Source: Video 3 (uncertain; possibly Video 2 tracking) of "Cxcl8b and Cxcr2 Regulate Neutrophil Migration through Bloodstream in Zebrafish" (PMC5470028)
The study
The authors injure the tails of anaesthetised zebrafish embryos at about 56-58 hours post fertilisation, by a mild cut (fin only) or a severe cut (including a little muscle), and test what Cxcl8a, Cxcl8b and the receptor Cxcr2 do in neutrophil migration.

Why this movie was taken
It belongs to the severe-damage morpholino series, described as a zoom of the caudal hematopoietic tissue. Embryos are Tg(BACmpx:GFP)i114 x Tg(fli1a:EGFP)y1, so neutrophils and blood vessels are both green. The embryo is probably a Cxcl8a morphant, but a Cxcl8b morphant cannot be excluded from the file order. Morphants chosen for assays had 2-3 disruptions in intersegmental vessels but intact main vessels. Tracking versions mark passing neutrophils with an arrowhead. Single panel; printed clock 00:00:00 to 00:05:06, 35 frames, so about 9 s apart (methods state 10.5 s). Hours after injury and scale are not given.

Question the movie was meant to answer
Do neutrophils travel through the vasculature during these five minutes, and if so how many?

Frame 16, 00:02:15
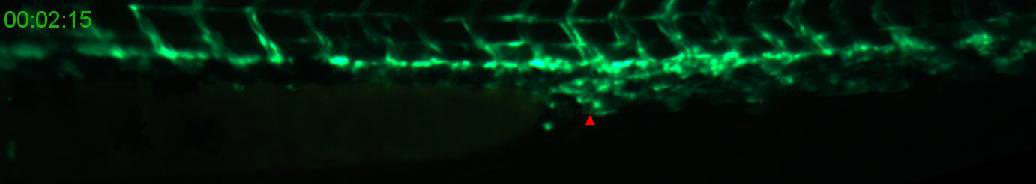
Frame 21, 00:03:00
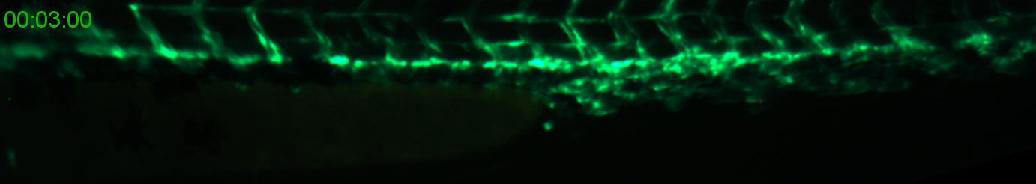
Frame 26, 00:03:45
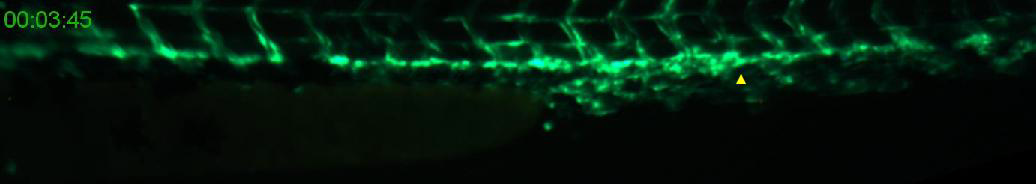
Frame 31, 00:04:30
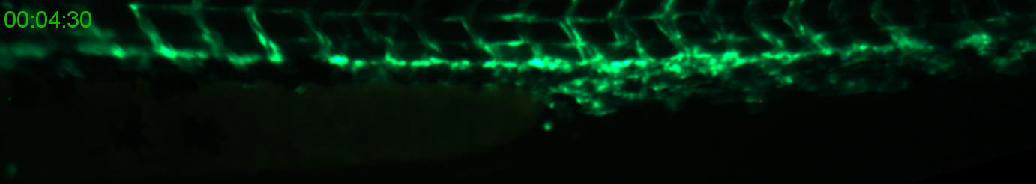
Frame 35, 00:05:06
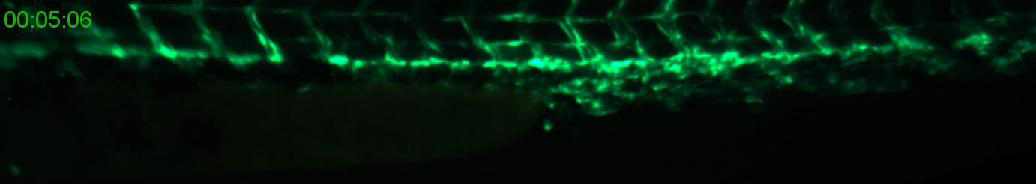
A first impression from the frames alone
Neutrophils arrest and restart at separate places in the venous bed while another cell keeps running. Seen: the second marked cell crosses the CHT in two fast steps (frames 26-28), almost stops in the ventral meshwork (frames 28-32), and has left by frame 33. During part of that stop, the unmarked cell farther headward accelerates under the axial vessel (frames 26-31). The first marked cell went past the same stretch of ventral CHT at high speed around frames 15-16. Inference: a general halt in flow cannot explain the arrest, and a simple narrow point on one shared path fits poorly. Local adhesion to venous endothelium fits better, though the two marked cells may have used neighbouring channels, since the second ran slightly more dorsally. Known: leukocytes can roll and arrest on venous endothelium. Whether Cxcl8 knockdown changes how long they pause is open.

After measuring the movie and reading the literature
A blood-borne neutrophil slows, then moves on
One of four arrow-marked green cells in these zebrafish tail movies slowed almost to a stop for five frames, while another cell nearby was still being swept along for part of that time, but the movie cannot tell sticking to the vessel wall from a slow or tight spot in the vein network.

Limits first. Whether the cell stuck to the vessel wall is untested and cannot be tested here: neutrophils and vessels are the same green, and no flow marker or adhesion blockade was used. No independent repeat was found. A multi-frame stop was seen in 1 of 4 distinct arrowed cells; two of the four are judged from arrowheads only.

What is there. In the arrow-free copy of this movie, the second marked cell drifts slowly near x 760, leaves at frame 26, crosses the ventral plexus in two steps of roughly 58 and 43 pixels, and then almost stops: in frames 28-32 it moves only from x 645 to 638. In frame 33 it is a streak, then gone. Drift is about one pixel over the movie. The stop is real, but it is a slow creep.

An unmarked spot leaves x 499 at frame 25 and speeds up headward, passing about x 405 and 339 in frames 28-29. So blood was still moving at the start of the stop; the last two frames have no such witness. The more obvious spots farther headward creep tailward.

One statement fails. The first marked cell crossed x 640 quickly but slowed in the same mesh in frames 15-16, about 45 pixels farther headward. The argument against a geometric cause is therefore weaker.

What it means. A general halt is unlikely. Local retention is the best reading, but adhesion cannot be separated from a branch, bend or slow channel; the stop lies beside a gap in the mesh. Venous rolling and arrest of neutrophils are well known (set out in PMC8453019). The source paper counts passing cells and, in what I read, does not analyse pauses.

A caution about the files. f3/f4 show the same embryo and the same frames: f3 1-6 and 7-17 match main 12-17 and 25-35, with main 18-24 missing. The clocks differ, 3.8 against 9 seconds per frame, and nine frames of f3 are exact repeats. Each captioned video pair has its own condition, and arrow counts suggest f3/f4 is the control and this movie the Cxcl8a morphant. Genotype and the stop's length in seconds are therefore uncertain. A mistake in assembling or uploading files would explain this; I cannot say how it arose. Nothing here bears on whether Cxcl8 knockdown changes pausing. I score the finding low: one real, ordinary event with an undetermined mechanism.

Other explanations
1) Receptor-mediated rolling/arrest: fits creep then abrupt release; no molecular or flow evidence; about 35-40%. 2) Bend, branch, narrow channel or locally slow flow: fits the place beside a mesh gap and cell 1 slowing in the ventral mesh; against, cell 1 crossed x 640 without slowing, though possibly by a more ventral channel; about 35-40%. 3) General flow halt: against, another cell moves headward in f28-29; no independent moving cell was found in f31-32, so a halt late in the stop is not excluded; under 10%. 4) Identity swap with a resident cell or a focus change: the spot appears as cell 2 arrives and goes as a streak starts, which argues against it; about 10%. 5) Drift, arrow or compression artefact: excluded by the arrow-free copy and 1 px drift; under 3%.

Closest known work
Nearest opened: PMC8453019 (passages), zebrafish CD18 deficiency: sets out capture, rolling, arrest and crawling, and counts neutrophils circulating in the posterior caudal vein for 5 min after tail transection. Same vessel and assay type; the passages read report no individual stop-and-go. Left as new: only the trace of one stop in one zebrafish plexus, with no mechanism. PMC5470028 (source, opened). Not opened, search openings only: PMC8222393 (flow regions permissive for tumour-cell arrest), PMC6026200 (pillars in the caudal vein plexus), PMC5054008 (red-cell flow in the plexus), PMC7604347 (neutrophil migration from haematopoietic sites to wounds).

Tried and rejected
Reading the two conspicuous spots at x 231-305 as the accelerating cell: they creep tailward. Kymograph on the arrowed movie: red-arrow ringing gives false streaks; repeated on f5. f3/f4 as an independent repeat: same frames. A cross-file registration without rotation failed (0.31) and one run returned nothing; with rotation it reached 0.998. The unmarked spot as marked cell 1 newly parked: a spot is already measured there at f14, with similar strength to f24, before cell 1 arrives. Against this, box signal rises 105->114 over f18-21, so some change of identity or focus there is not fully excluded.

